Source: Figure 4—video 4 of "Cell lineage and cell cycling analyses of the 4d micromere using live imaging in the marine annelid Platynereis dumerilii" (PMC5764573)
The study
The authors use long-term confocal imaging of live Platynereis dumerilii embryos to trace, cell by cell, the descendants of one early embryonic cell, the 4d micromere, whose two daughters are ML (left) and MR (right).

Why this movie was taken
It is one of a set showing each sub-lineage of ML in the same wild-type embryo (Sample A). At the four-cell stage only the D quadrant was injected with mRNAs for HistoneH2A-mCherry (nuclei), mVenus-Cdt1(aa1-147) (nuclear cell cycle reporter) and EGFP-caax (membranes); all are shown in grey. Spots placed by hand in Imaris mark traced nuclei: blue, ML lineage; yellow, 4ml, a daughter from the fourth division of ML; orange, MR lineage (only partly traced); pink, putative primordial germ cells. Single panel, posterior view. Stacks about 60–70 µm deep, every 10 min from about 8 h after fertilization, at an estimated 26–28°C. Clock shows elapsed time (h:min:s). Scale bar 20 µm.

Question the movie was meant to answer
Where are the 4ml descendants over time, and how do they behave relative to the other traced cells?

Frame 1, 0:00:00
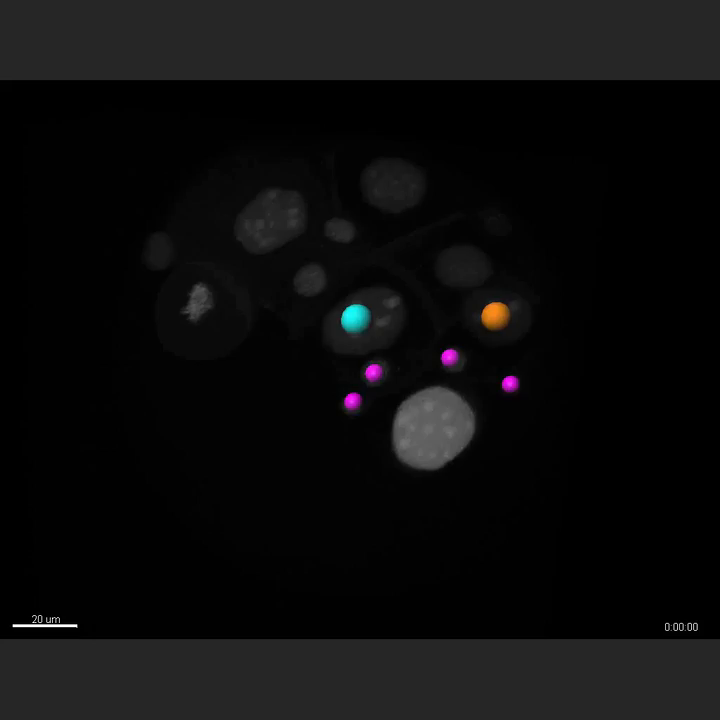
The posterior end of this *Platynereis* embryo holds a small, stereotyped stem-like lineage. In spiral cleavage the 4d micromere splits into left and right founders, ML and MR. Other work shows that each then divides repeatedly and unequally, first giving off tiny putative primordial germ cells (two per side) and then daughters that contribute mainly to trunk mesoderm. The movie asks where the descendants of one later daughter, 4ml, go and how they behave relative to the rest of the lineage.

The first phase is already complete. Four putative germ cells, two beside each founder, lie between ML and MR and a large, strongly labelled nucleus, which is probably that of the yolky macromere 4D. Their nuclei are far smaller than ML's, which is roughly 20–25 µm long, a sign of how unequal those divisions were. ML and MR each carry a single traced nucleus and ML's is rounded and uncondensed, so it is in interphase; no spot marks 4ml because it has not yet been born.

Neighbouring untraced D-quadrant cells, probably largely ectodermal 2d descendants, cycle on their own schedules: one large cell has condensed chromosomes gathered in a plate, consistent with metaphase. The dark area below is uninformative about cell number, since other quadrants received no mRNA.

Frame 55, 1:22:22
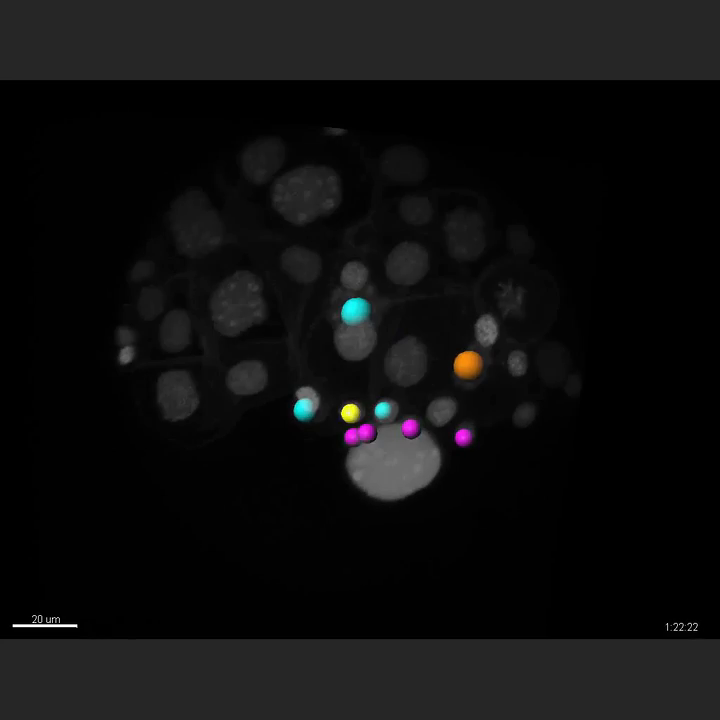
ML is now working through its stem-like series: three more daughters appear in about 80 minutes while ML keeps a single large founder. The first, 3ml, is present by 0:12 between the left and right putative germ cells; 4ml follows at about 0:43, first seen between the two left germ cells, and 5ml by about 1:15. Births spaced about 30 minutes apart imply very short cycles, probably with little or no gap phase.

By the end the daughters form a short row in birth order, 3ml nearest the midline, 4ml next and the newest outermost. ML probably keeps budding toward the germ cells while its division site shifts outward. 4ml stays undivided beside its sisters, 4–7 µm in projection from the nearest germ cell, with no sign of migrating away. The four germ cells stay undivided, with the left pair closer together and, in projection, against the presumed macromere nucleus. MR carries one spot, but its tracing is incomplete. Nearby untraced D-quadrant cells have multiplied markedly.

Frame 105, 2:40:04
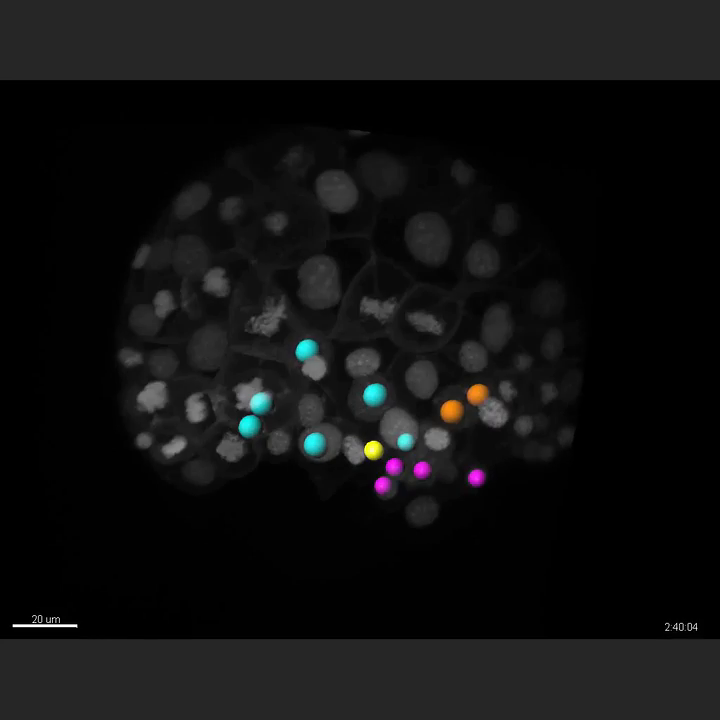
ML appears to move from budding small daughters to a more even split. 6ml appears at about 1:52, farther out than 5ml and extending the birth-order row. By 2:27 two similarly sized spots replace ML's single large one; companion tracing of the same embryo names the outer one 7ml, so the inner one is the founder, though hand-set spots need not report cell size. By 2:41 6ml is a pair, about 50 min after its birth. This later-born cell therefore divides before its older sisters, so cycle length depends on more than age.

4ml remains a single cell beside 3ml and the putative germ cells. It shifts with this cluster rather than travelling outward, perhaps because it is arrested or cycling slowly. All four germ cells also remain undivided. MR now has two spots, fitting a division, though its tracing is partial.

The presumed macromere divides. By 2:04–2:12 its large nucleus has broken down, the label has spread through the cell and condensed chromosomes lie inside; two chromatin masses are apart by 2:18 and two dimmer nuclei follow. Many untraced neighbours contain condensed chromosomes by 2:40, making that tissue more crowded.

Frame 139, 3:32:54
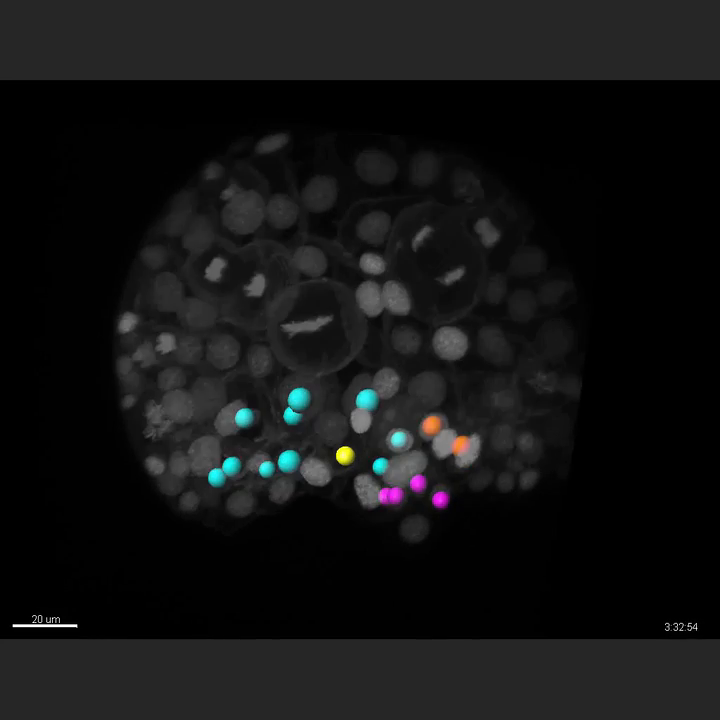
The ML lineage enters a burst of divisions that bypasses its older descendants, growing from seven traced cells to eleven, including 4ml. 5ml condenses its chromosomes at 2:55 and is a pair by 3:04, under 2 h after its birth. The two sisters seen at 2:27, 7ml and the founder, divide almost together, each pair present by 3:14; the founder's smaller daughter lies close to 3ml. A 6ml daughter then divides by 3:32, after a condensed plate appears beside it.

4ml stays single, and in companion tracing of the same embryo 3ml does too, so the two oldest mesodermal daughters are either arrested or cycling slowly. The four germ cells stay undivided and draw together, their projected spread falling from about 30 to 17 µm. 4ml stays in the mesodermal row but its gap to the nearest germ cell more than doubles, from about 8 to 19 µm, so it no longer shifts with that cluster.

MR's spots go from two to one and back, which fits partial tracing as well as division. Large untraced neighbours are rounded in metaphase and anaphase.

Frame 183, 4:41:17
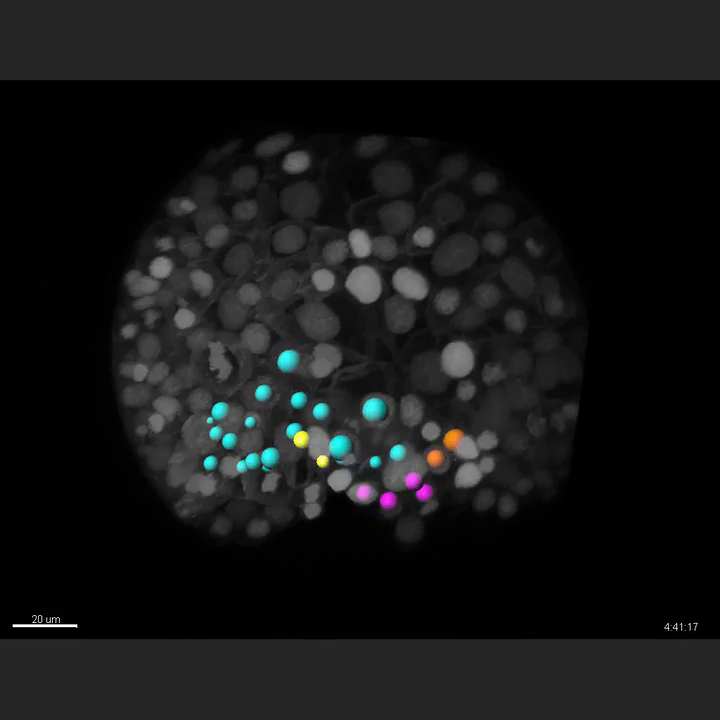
4ml finally divides, one spot at 4:18 becoming two by 4:28, so its stillness was a long cycle and not an arrest. Born at about 0:43, it took about 3.7 h, several times longer than the founder's early cycles. Companion tracing of the same embryo shows its older sister 3ml dividing in the same 10 minutes, after about 4.2 h, so both are slow. 4ml's daughters stay in the mesodermal row, about 9–10 µm apart in projection at 4:41 and slightly farther from the midline than at 3:32, with no sign of joining the germ cells.

The rest of the ML lineage roughly doubles, from ten traced cells to about twenty. The large medial founder condenses its chromosomes at 3:54 and has a smaller companion by 4:07, so it probably still divides unequally; it condenses them again at about 4:35 and gains another companion by 4:41, a cycle of about 40 min. The outer descendants become a crowded block, probably the forming left mesodermal band.

The four germ cells remain undivided near the midline, fitting other work in which they show no DNA synthesis after 8 h of development (PMC3348064). A large untraced neighbour is in metaphase at 3:32 and another in much the same place at 4:18; if they are mother and daughter, that cycle lasts about 45 min.

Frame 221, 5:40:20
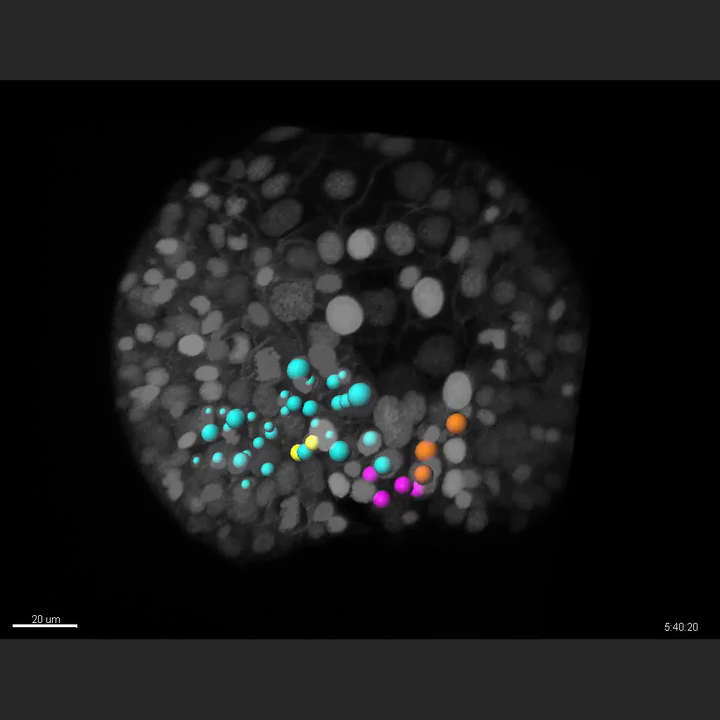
The left lineage pauses and then divides in a burst. ML descendants outside 4ml hold at about 20 traced cells until roughly 5:09, then reach about 30 by 5:40, suggesting loosely synchronised cycles. Much of the late increase lies between two large cells, which companion tracing of the same embryo assigns to 7ml (outer) and to the founder's last branch (medial). Both stay large while smaller cells of their own branch appear beside them, as continued unequal division would produce.

4ml's daughters remain two cells for more than an hour after their birth, so their subclone lags behind most of its relatives. They close from about 10 to 5–6 µm in projection, overlapping at 5:18. The companion lateral view shows them also moving inward, from about 13 to 23 µm deeper than the germ cells, so they are carried toward the anterior while barely shifting in posterior view. 3ml's daughters, nearer the midline at 4:42, lie alongside them by 5:40, so the birth-order row is breaking up.

The four putative germ cells again do not divide and stay clustered near the midline, a further sign of quiescence. MR gains a third spot by 4:50, but partial tracing leaves its division uncertain. Untraced neighbours continue entering mitosis, with metaphase plates near the band.

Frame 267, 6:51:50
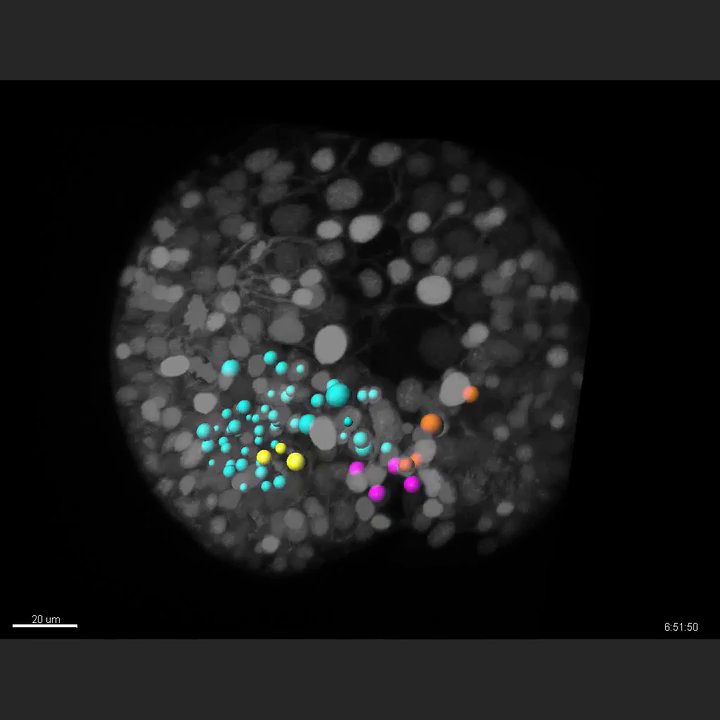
The 4ml subclone grows slowly and loses synchrony. One of its two daughters divides between 6:14 and 6:27, about 2 h after its birth, while the other has still not divided by 6:51. That cycle is shorter than 4ml's own (about 3.7 h), so the earlier delay was not passed on unchanged. The three cells stay within about 12 µm of each other and about 19 µm from the nearest germ cell in projection. They are flanked by more relatives: companion tracing of the same embryo shows 3ml's few descendants passing to their far side by 6:31, reversing the original order, so neighbours rearrange rather than hold fixed places.

The rest of ML rises from about 30 to 45 traced cells. The two large cells, one in the 7ml branch and one in the founder's last branch, separate from about 21 to over 30 µm in projection as smaller cells of both branches fill the space between them. ML cells next to the germ cells also multiply; these belong to the founder's last branch, so its youngest progeny occupy the midline.

The four germ cells still do not divide. MR reaches four spots by 6:51, probably through division of the cell beside them. Large untraced neighbours pass through mitosis and leave smaller nuclei.

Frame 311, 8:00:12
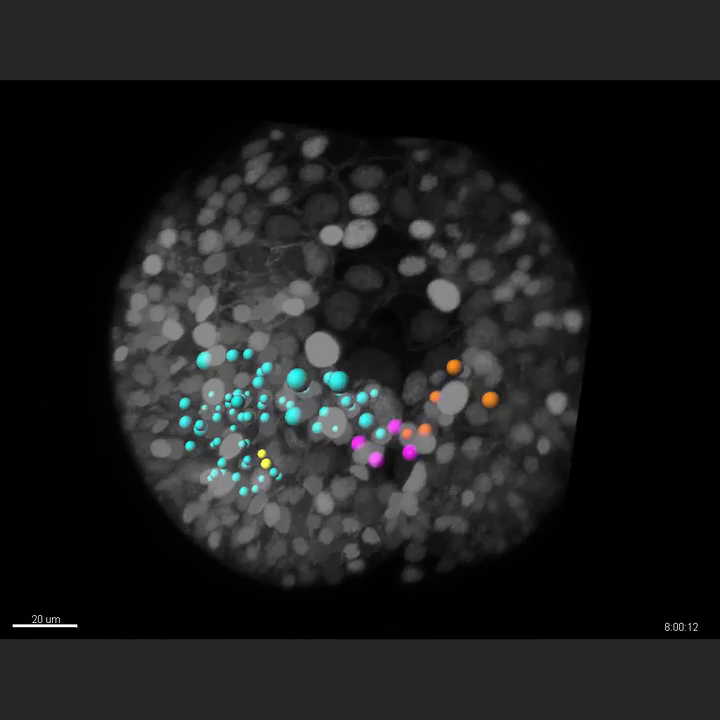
The 4ml subclone catches up: it reaches four traced cells by 7:35, with two close pairs, so the sister undivided at 6:51 has probably now split. That cycle took about 3 h, against about 2 h for its sister. Only two of the four are marked by 8:00. The companion lateral view of the same embryo also shows two, so gaps in tracing are likelier than masking, and no fragmenting nuclei suggest cell death. The visible pair lies about 29 µm in projection from the nearest germ cell, up from 19, and about 40 µm deeper, up from 30, so the subclone moves away from the midline and toward the anterior with the presumed left mesodermal band.

One large cell of the founder's last branch gains a smaller neighbouring spot by about 7:26, and two similarly large spots lie there by 7:35. A division is likely, but hand-set spot sizes leave its symmetry open. The rest of ML reaches roughly 55. On the right, MR gains a fifth spot by 8:00, probably from its large cell, loosely mirroring the left.

The four germ cells remain clustered and undivided, still consistent with quiescence.

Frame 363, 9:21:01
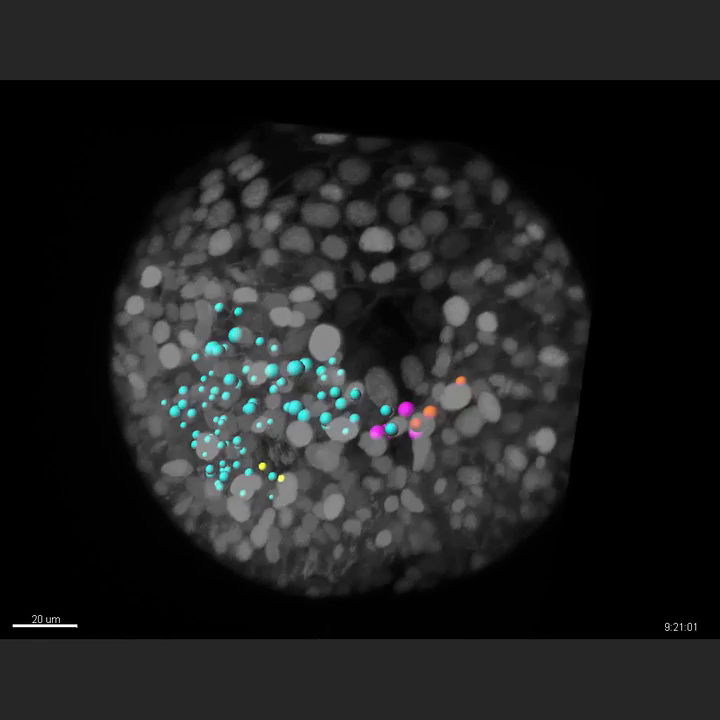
The left mesodermal lineage keeps proliferating while the 4ml subclone pauses. All four 4ml descendants are marked again at 8:25, so the two missing at 8:00 were not dead. The count never exceeds four and only two show by 9:21, in the companion lateral view as well, so incomplete tracing is likelier than masking and the true number is uncertain. They look like the band's edge from behind, about 33 µm in projection from the nearest visible germ cell (29 at 8:00), but the lateral view of the same embryo places them about 40 µm deeper than the germ cells, inside the anterior part of the band. Nothing suggests that they join the midline cluster.

The rest of ML rises from about 55 to 70 traced cells. Mid-sized cells replace the two largest cells of the founder's last branch, which probably divided. The outer band reaches about 14 µm farther on the side away from 4ml, probably through growth and rearrangement.

At the midline, the putative germ cells bunch closer and two ML cells from the founder's last branch now lie among them, perhaps the start of a shared posterior niche. Four germ cells are visible until 8:53; at 9:21 three are clear and one is largely hidden behind an ML cell's spot. None divides. MR falls to three visible spots, which partial tracing or masking could explain. Large untraced neighbours are in mitosis at about 8:15.

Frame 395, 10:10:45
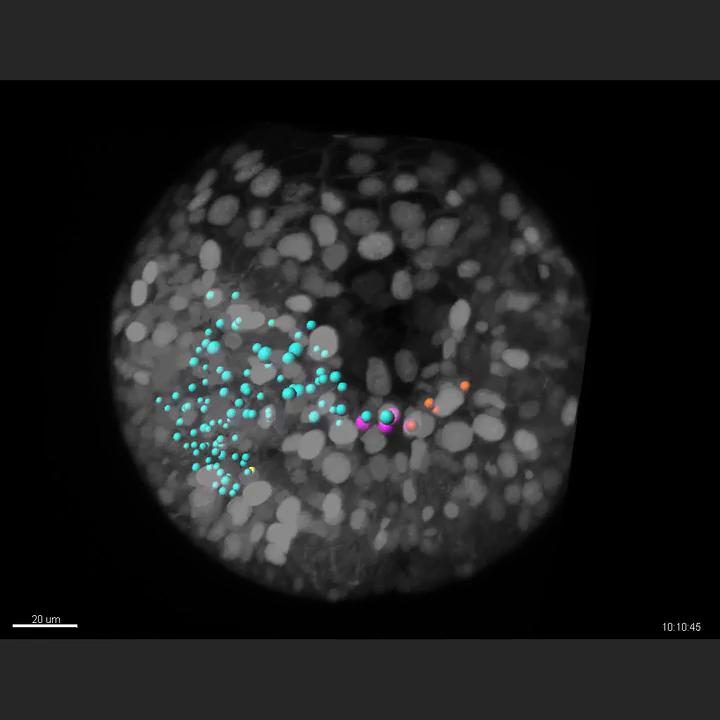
The left mesodermal band keeps dividing while 4ml's subclone stays small beside it in posterior view. The rest of ML rises from about 70 to roughly 85 traced cells, many of them small and tightly packed next to the 4ml descendants; companion tracing of the same embryo assigns most of these neighbours to 5ml. With little outward spread of the band, this suggests that division is subdividing and crowding existing tissue.

Two 4ml descendants separate from about 7 to 10 µm in projection by 10:01, when a third appears close beside one of them. It could be newly born or a cell picked up again by the tracing; the count still does not exceed four, so a new division is unproven. Only one shows at 10:10, and the lateral view agrees, so this too is probably a tracing gap. None joins the midline cells.

All four putative germ cells are clearly visible again from 9:36, confirming that one was hidden at 9:21. They remain undivided, now in a flatter group with two ML cells still among them. Beside them, one MR spot becomes a persistent close pair by 9:45, consistent with division.

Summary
Descendants of 4d build the left mesodermal band through a stem-like founder, ML, whose later-born daughters do most of the multiplying. At 0:00 four putative germ cells have already been born and ML is a single large interphase cell. By about 2:00 it has added a birth-ordered row of 3ml to 6ml about every 30–40 min, with 4ml appearing at about 0:43. At 2:27 two similarly marked cells, 7ml and the founder, replace the single large one, and smaller cells then appear beside each, consistent with continued unequal division.

Later-born branches expand in bursts. Traced ML cells outside 4ml number about 20 at 4:41, 30 at 5:40, 55 at 8:00 and 85 at 10:10, packing into a presumed left mesodermal band. 4ml divides only at 4:18–4:28 and reaches four cells by 7:35. The germ cells never visibly divide, as expected from their lack of DNA synthesis after 8 h (PMC3348064), and gather at the midline, where two ML cells lie among them by 9:21. MR partly mirrors this, but its tracing is incomplete.

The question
The movie answers it partly. 4ml is born near the midline beside 3ml and the germ cells, and its descendants remain a small, coherent group that appears at the band's edge from behind. Their projected distance from the nearest visible germ cell grows from about 8 µm (2:40) to 20 (5:40) and 29 (8:00), then stays at about 26–36 µm, depending on which cells are marked. The companion lateral view of the same embryo adds the larger movement: they go from about 2 µm deeper than the germ cells at 2:40 to 23 at 5:40 and 40–45 from 8:00, ending in the anterior part of the band near 3ml and 5ml descendants. None visibly joins the midline cluster. They divide later and less often than most traced ML cells (4:28, 6:27, 7:35), though 3ml is as slow. Whether they migrate or are carried by tissue growth is unresolved, as is their fate. From 8:00 some are unmarked in both views, probably through tracing gaps, so the final count is uncertain.

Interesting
1. First-cycle length falls with birth order: about 4.2 h in 3ml, 3.7 h in 4ml, 1.8 h in 5ml and 0.8 h in 6ml, the other branches being read from companion tracings. 4ml's daughters then take about 2 and 3 h. Inherited cell size or regulators may set this. The timing is fairly certain, within one 10 min stack; the cause is a guess. Measuring cell volume and Cdt1 levels per cell, then altering size or cyclin supply, would test it.

2. Two ML cells settle among the undivided germ cells from 9:21. Companion tracings exclude 3ml to 7ml as their source, so they come from the founder's last branch. They might found the mesodermal posterior growth zone, which other work finds next to the germ cells and synthesising DNA from about 14 h (PMC3348064). The proximity is likely, as the lateral view agrees; the role is speculative. Later fate tracing and ablation of these cells would test it.

3. 3ml's descendants start nearer the midline than 4ml's but pass to their far side by 6:31 in companion tracing, so birth order does not fix final order. The crossing is clear in projection; active migration against passive sorting is open. Three-dimensional membrane imaging of both subclones, with protrusions scored, would test it.

